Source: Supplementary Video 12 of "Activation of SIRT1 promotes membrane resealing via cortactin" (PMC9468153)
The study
The authors injure the plasma membrane of cultured cells and isolated mouse muscle fibres with a laser, and test what the deacetylase SIRT1, its activator resveratrol and the actin-binding protein cortactin do in resealing and in the actin cytoskeleton.

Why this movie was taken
It belongs to a pair testing actin polymerisation. By its number it should be a C2C12 mouse myoblast treated with resveratrol (12 h; 50 or 30 µM in different parts of the paper) plus the actin polymerisation inhibitor cytochalasin D (30 min; 10 or 1 µM); the frames carry no label, so the treatment is inferred. Green is actin-GFP. Single confocal view, 100x objective. A 1 x 1 µm spot was irradiated at 405 nm, 15 times over about 20 s; the site was chosen on the cell edge. Images were generally taken every 5 s before and after injury; the movie has 35 frames and no clock or scale bar. The white square is not explained; it may mark the region around the injury.

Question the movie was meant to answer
How do actin-GFP and the cell edge behave around a laser injury under this combined treatment?

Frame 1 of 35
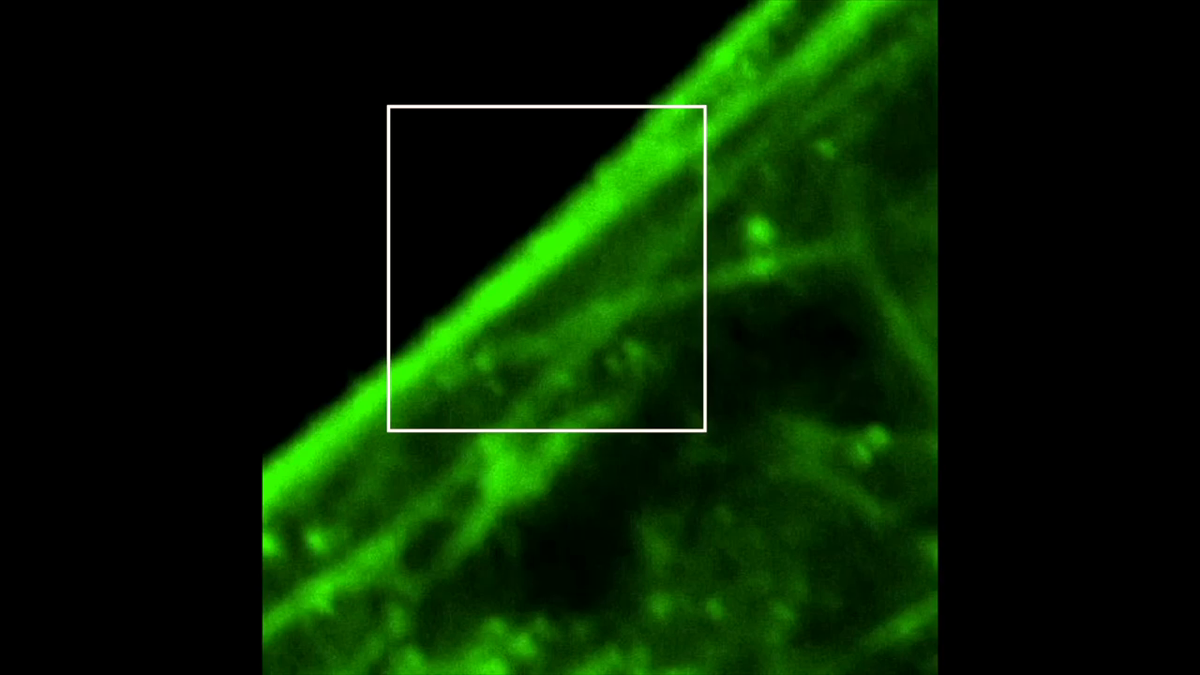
The cell, probably a C2C12 myoblast, borders itself with a thick cable of actin filaments lying just beneath the plasma membrane, which probably carries tension along the edge. Actin-GFP reports both filaments and unpolymerised monomer, so the intense, nearly straight band is most likely bundled, contractile cortex, splitting into two strands at one end. Deeper in, thinner cables meet at nodes among bright puncta and actin-poor areas. Cytochalasin D blocks filament barbed ends, and such foci and nodes would fit the inferred treatment, but the puncta could also be actin-coated vesicles.

The intact cable argues for caution. In chick fibroblasts and muscle cells, 30 min of the related drug cytochalasin B rounded the cells and dispersed cortical actin and stress fibres into patches (PMC4847871). Either the dose here is milder, or this bundle resists the drug, or the treatment is not the one inferred.

The edge is smooth and continuous, with no gap, bleb or local actin build-up inside the square, so the cell appears uninjured. The laser should tear membrane and probably cortex together. In other cells, calcium entry then drives cortical disassembly and membrane repair, followed by actin assembly at the wound. Resveratrol, through SIRT1 and perhaps cortactin, is proposed to favour that repair; the test is whether actin can still gather when barbed-end growth is blocked.

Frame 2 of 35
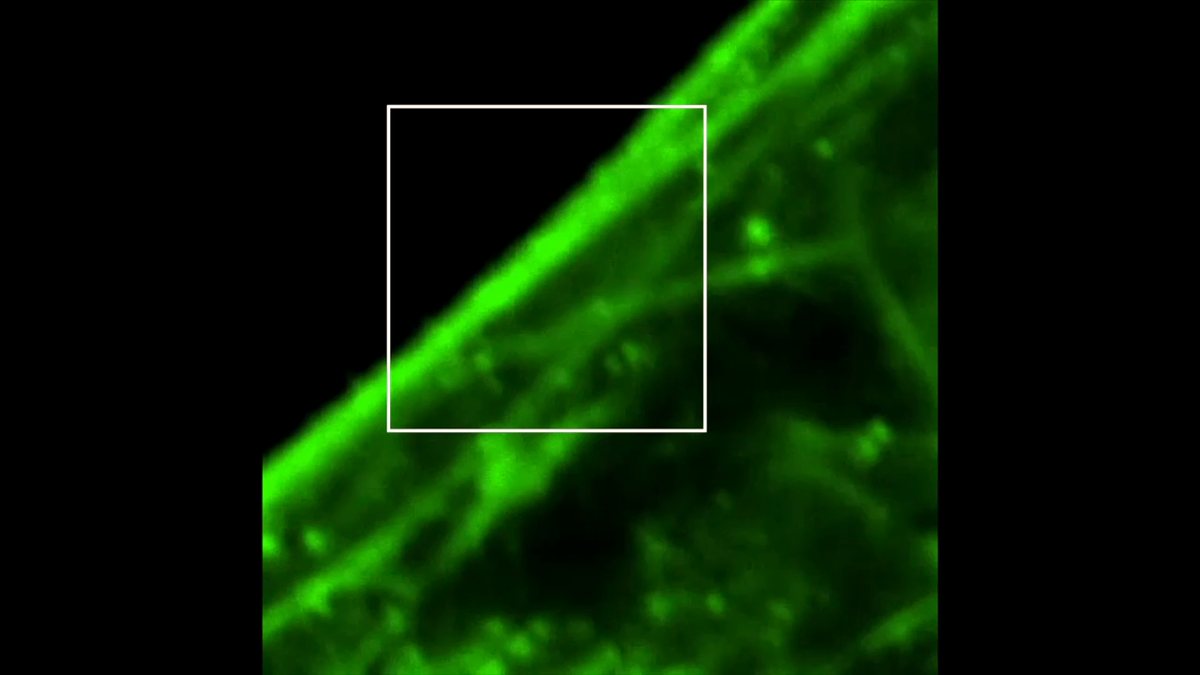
The cell's actin architecture holds steady over this interval, so this frame serves as a second pre-injury baseline. The elapsed time is probably nearer 10–15 s than one 5 s acquisition, because this step changes the image more than later single steps do. The cortical cable keeps its position and thickness along the edge inside the square and dims only as much as the rest of the cell, which suits bleaching. There is no gap or bulge, and the deeper node with its radiating strands stays in place. The membrane and cortex therefore still look intact.

A few puncta shift very slightly, such as the paired ones deep in the cytoplasm, while the cables beside them stay put. That would suit small, loosely tethered bodies, either actin foci or actin-coated vesicles, but the shift is too small to tell these apart or to call it directed transport.

This stability does not reveal whether polymerisation is blocked: crosslinked bundles with slow subunit exchange would look the same over several seconds, with or without free barbed ends.

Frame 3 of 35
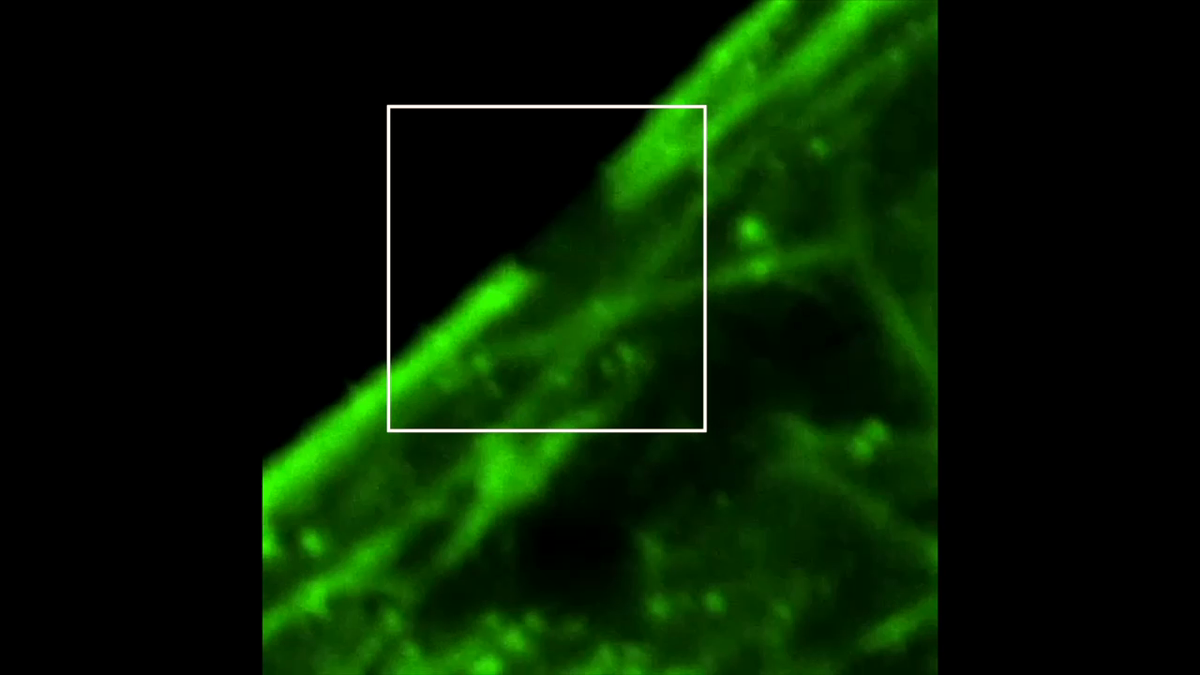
The laser has now struck: the cortical actin cable has lost a short segment inside the square, leaving two blunt ends with only faint actin-GFP between them. The 405 nm light may have destroyed filaments and torn the membrane, but it also bleaches GFP, so the loss of signal alone could leave dark actin spanning the gap. No dye reports membrane rupture here.

The lower arm has already begun to slide away from the injury, carrying its brightness pattern with it by about a twentieth of the gap's width, while the upper arm has not measurably moved along the edge. That small one-way shift is the first hint that a loaded bundle has been cut rather than only bleached. Most of the missing signal was still lost on the spot, since the slide is far too small to have opened the gap, and the deeper strands and node hold.

A faint, slightly recessed edge still bounds the cytoplasm, without a visible bleb. Actin has not gathered at the wound or its flanks, but this is probably too early to credit cytochalasin D, and the irradiation series may not be complete. Refilling from the ends or cytoplasm is the next test.

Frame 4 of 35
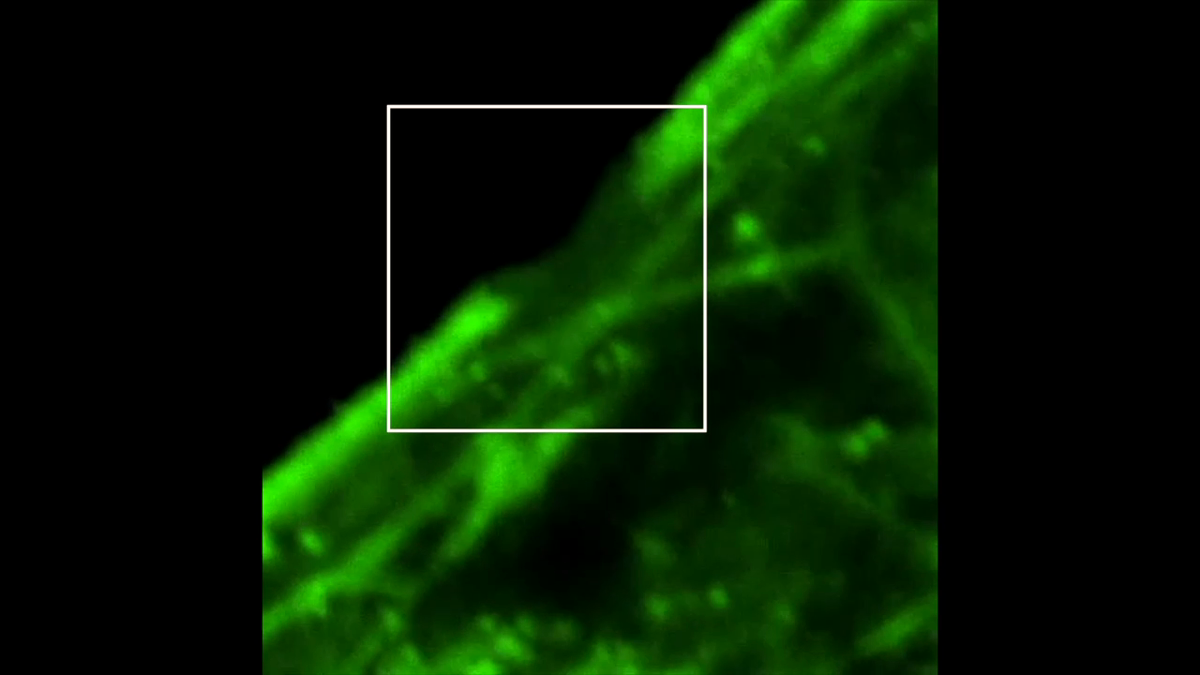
The cut cortical cable is now recoiling: both ends pull away from the injury along the cell edge, and the gap between them widens by roughly half. Along its whole visible length the lower arm slides back by nearly the same distance, taking a small spur with it, so the arm moves almost as one piece; filament loss at the tip alone would not explain that. The laser therefore severed a bundle that was under tension, probably from myosin II or elastic prestress.

Without that support, the faint edge across the gap bows inward while the deeper strands and node largely hold. Actin-GFP in the gap is slightly brighter but diffuse, which suits unbleached monomer diffusing in, or cytoplasm thickening as the edge sinks, better than new filaments. The edge looks continuous, but that does not show the membrane has resealed. No actin has gathered at the wound, as expected if barbed-end growth is blocked, though it is still early.

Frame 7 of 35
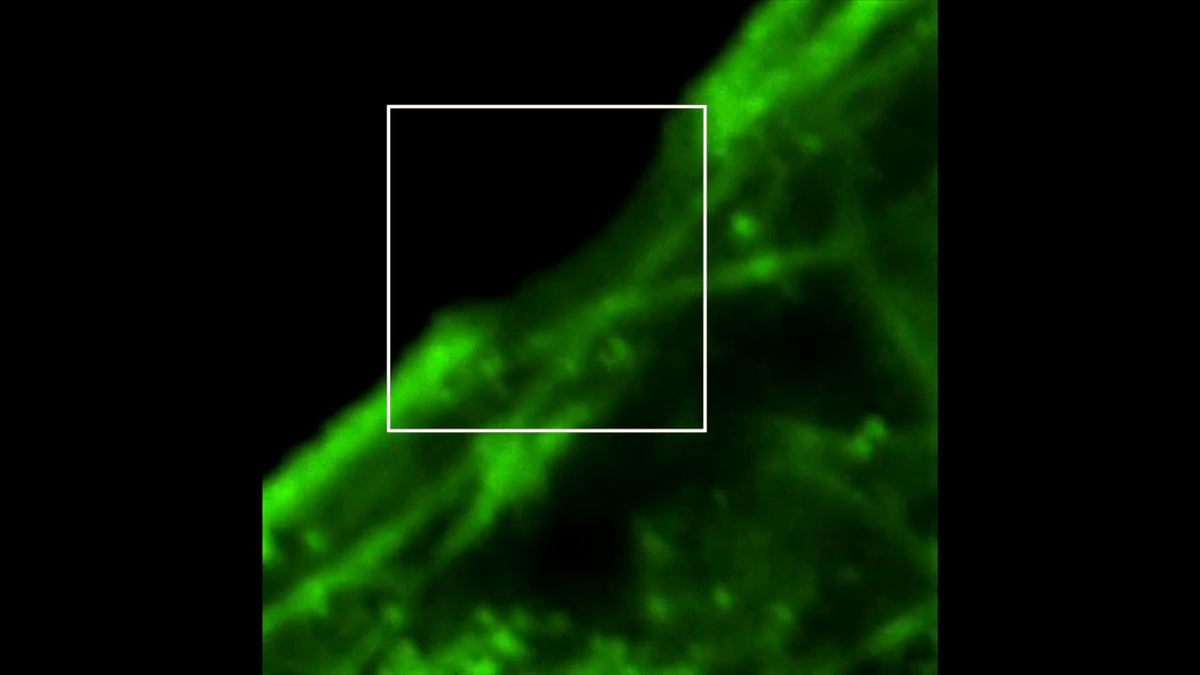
The severed cable keeps retracting, and the loss of its support is remodelling the cell edge. The upper arm now leads, pulling back almost twice as far as the lower arm, and together they widen the gap by more than half again over what is probably about 25 s, since the frames here are not evenly spaced. Such prolonged recoil does not by itself reveal active pulling: in other cells severed stress fibres were followed for 80 s and fitted as damped viscoelastic cables, with myosin II affecting both recoil and friction (PMC4559901). Neither passive recoil nor contraction needs new filament growth. The ends also become broader and less sharply defined, which would suit bunching or splaying of filaments; some disassembly cannot be excluded.

The faint margin sinks into a smooth, shallow arc toward the deeper strands, which hardly move and may now carry some of the load. A dim rim remains beyond each retracting end, so the bundle is partly sliding inside the margin.

The edge shows no bleb, but resealing remains unmeasured. Actin-GFP in the gap stays diffuse and no brighter than before, with no new band: consistent with blocked polymerisation, though without an untreated comparison it is not proof.

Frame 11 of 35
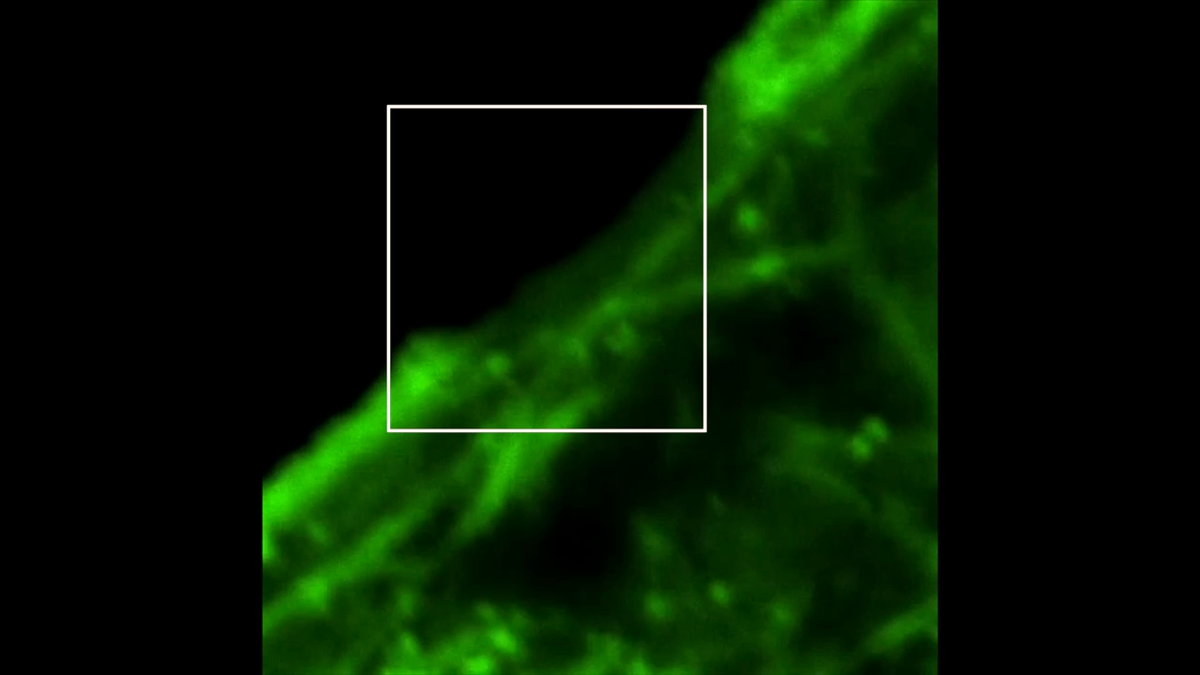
The severed cable is still retracting, but the upper arm is now slowing sharply while the lower arm keeps sliding at an almost unchanged pace. The gap widens by about a quarter over roughly 20 s, a lower rate than before. The upper arm's decay suits tension being spent against viscous drag and anchors; the lower arm's steady motion may mean weaker anchorage or continuing myosin contraction. The ends stay broad, and the upper arm looks loosened into a coarse mesh, as if bundled filaments are bunching or splaying. A punctum beside the lower arm drifts slightly toward the wound while the cable slides the other way, so it is probably not attached to the cable.

The middle of the exposed margin barely sinks further. Its flanks follow the retreating ends, flattening the arc until it runs nearly parallel to the deeper strands, which probably now support this edge. The deep node, steady until now, begins to narrow into an elongated strand, perhaps by stretching under redistributed load or by losing actin.

Actin-GFP forms no new band or ring at the margin. Blocked barbed-end growth would explain this, but the smooth edge cannot show whether the membrane has resealed.

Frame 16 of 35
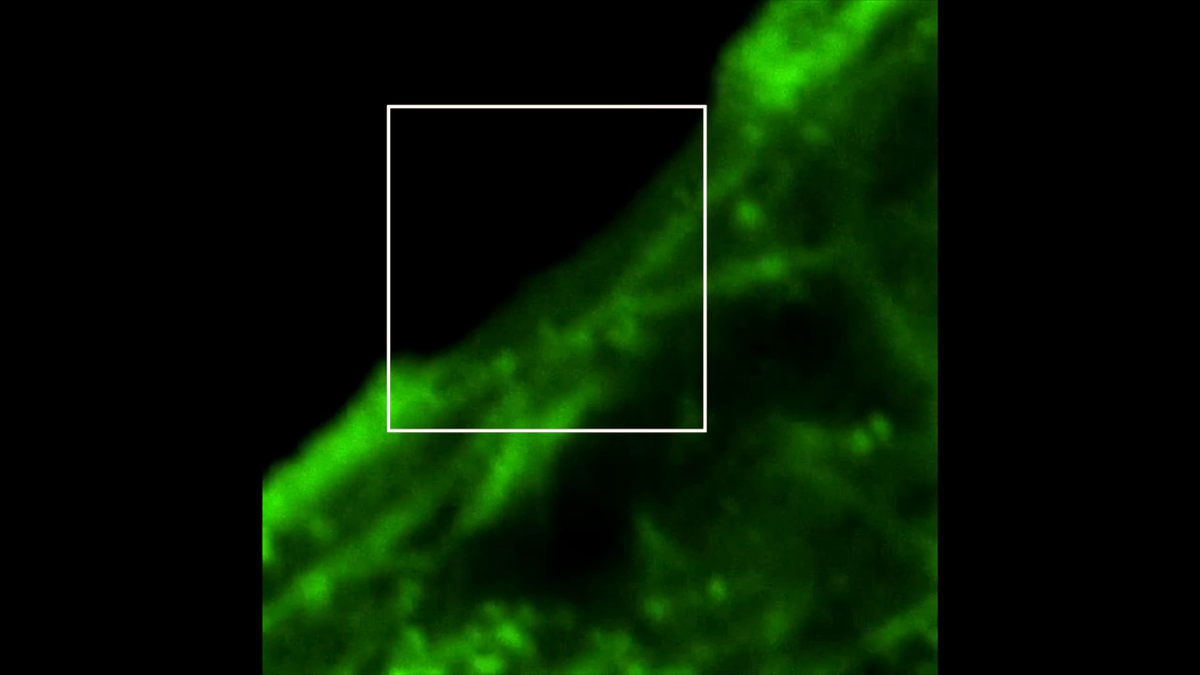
The severed cable's retraction has become one-sided: the upper arm has nearly spent its motion, while the lower arm keeps sliding back at almost its earlier pace and supplies about three quarters of the widening. The gap grows by only about a seventh over roughly 25 s, well below the previous rate. The upper arm has probably reached a balance between remaining tension and its anchors, whereas the lower arm is still pulled or is slipping past weaker ones. The lower arm's blunt shoulder sinks as its end slides back, while the nearby punctum again drifts slightly the opposite way, supporting the view that the two are not attached.

The middle of the exposed margin now holds its position, which suits support from the underlying strands. Those strands persist but look more diffuse, and a deep junction fades; filament loosening or loss could explain this, as could slight focus drift or bleaching.

Actin-GFP still builds no band, ring or focus at the margin. With the faint signal in the gap flat rather than rising, failed assembly becomes a more plausible reading than simply an early time point, though an untreated comparison is still needed, and membrane resealing remains unmeasured.

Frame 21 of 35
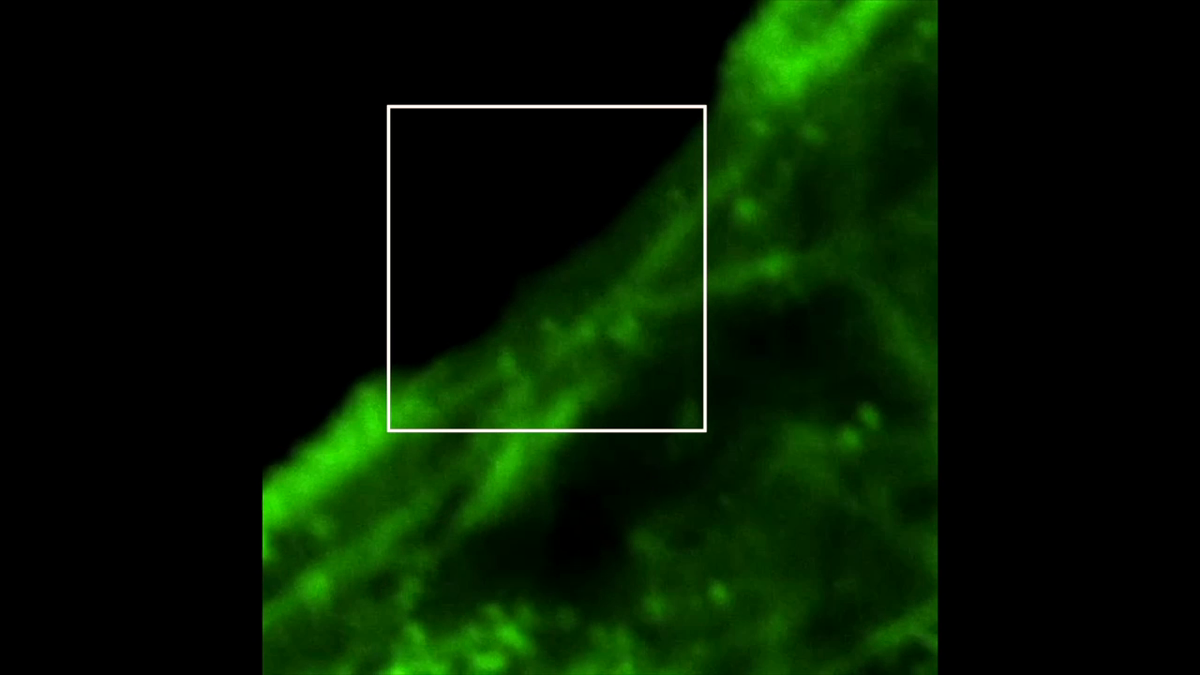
The lower arm of the severed cable keeps sliding back along the cell edge, now more slowly, while the upper arm barely moves, so the remaining retraction stays one-sided. Overall, the gap widens by only about a fifteenth over roughly 25 s, about half the previous rate. The upper arm is probably better anchored or has spent its tension, whereas the lower arm still slides or contracts.

The lower arm's bright blunt end draws away from a dimmer stub, while the neighbouring punctum now stays put. Some filaments may have stayed attached to the cortex as the main bundle slid past; loss of filaments from the tip is an alternative.

The exposed margin sinks beside this arm but otherwise holds. The strands beneath it persist and one looks better defined, so the diffuseness noted at frame 16 was probably focus drift more than filament loss. The deep node continues to thin.

Actin-GFP still forms no band or focus at the margin, extending the apparent failure of assembly; neither its cause nor membrane resealing is shown directly.

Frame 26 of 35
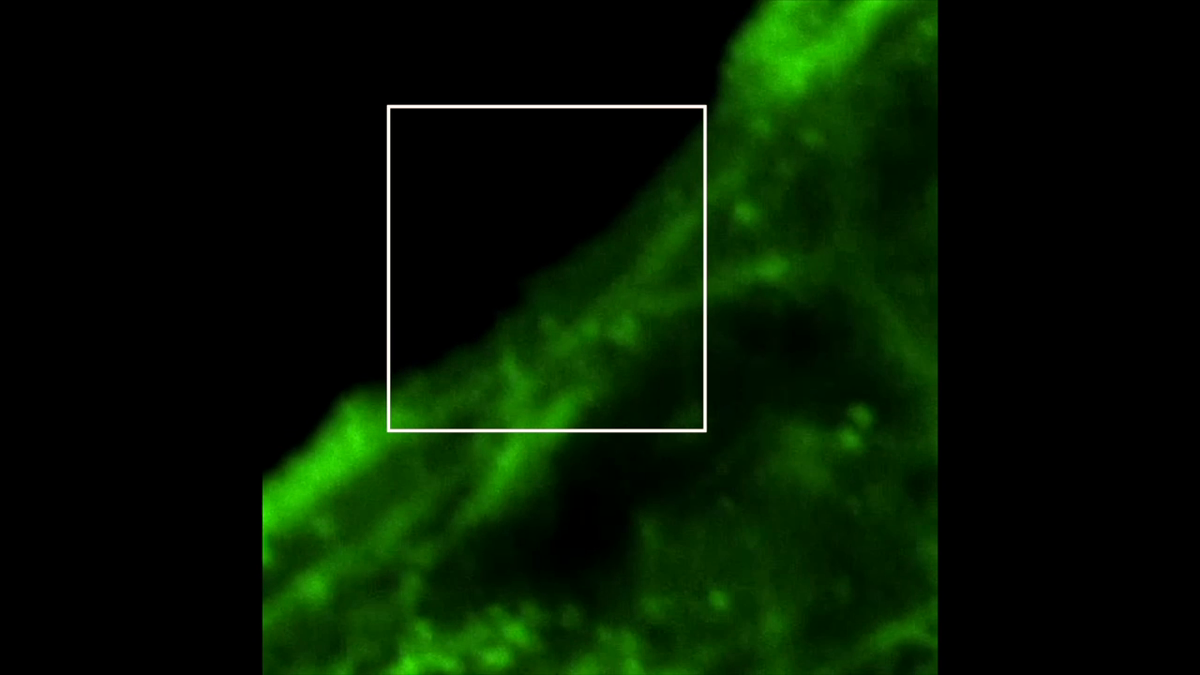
The lower arm of the severed cable is still creeping back along the cell edge, at nearly the pace of the previous interval, so it has settled into a steady slide and has not reached mechanical balance. The gap widens by only about a sixteenth over roughly 30 s, in small steps and mostly from this side, while the upper arm nearly holds still. The deeper strands beside the lower arm do not move with it, so the bundle is sliding past its neighbours rather than being carried along by whole-cell contraction. Weak remaining myosin pull or slow viscous slippage could drive this.

The dim stub ahead of the retreating end fades, probably as its last filaments are drawn back or disassemble, and the margin there settles slightly. Elsewhere the exposed edge holds, probably supported by the underlying strands. The nearby punctum now looks like the tip of a short spur joined to these strands, which would explain why it never followed the cable.

Actin-GFP still gathers nowhere along the margin, so slow sliding continues without visible rebuilding. This fits blocked barbed-end growth but does not report membrane resealing.

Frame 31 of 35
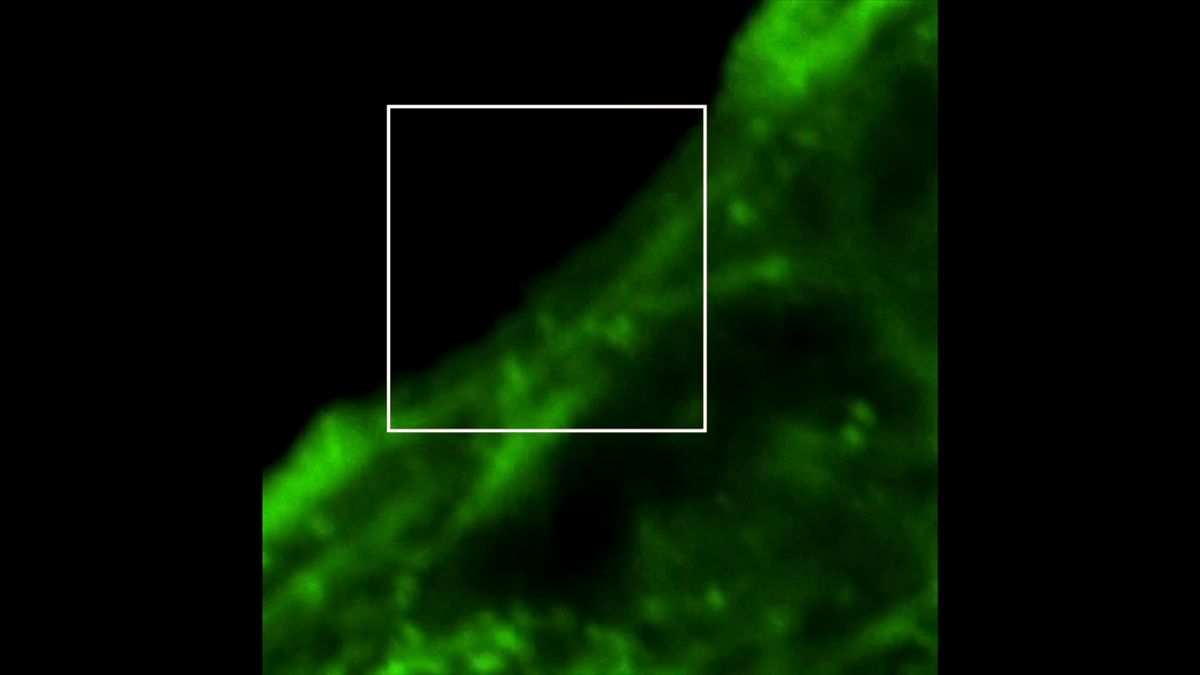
The severed cable continues its slow, one-sided creep without stopping. The lower arm's blunt shoulder slips back in small, successive steps, about as far as in the previous interval, while the upper arm stays almost put. Because a dim rim of actin trails ahead of the shoulder, the clear gap itself widens by only about 3–4% over roughly 25 s. Passive recoil should keep slowing, so low myosin II activity or gradual slipping of crosslinks and cortical anchors probably maintains the motion.

The deeper strands beside this arm move far less than it does, again indicating sliding past neighbours. The spur joined to them now looks shorter and more compact, perhaps because its filaments are drawn in or lost, though a slight focus change could look similar. The margin sinks a little beside the retreating shoulder but otherwise holds.

Actin-GFP still forms no new cable or focus along the exposed edge, so retraction continues without visible replacement. That still fits blocked barbed-end growth, but does not show whether the membrane has resealed.

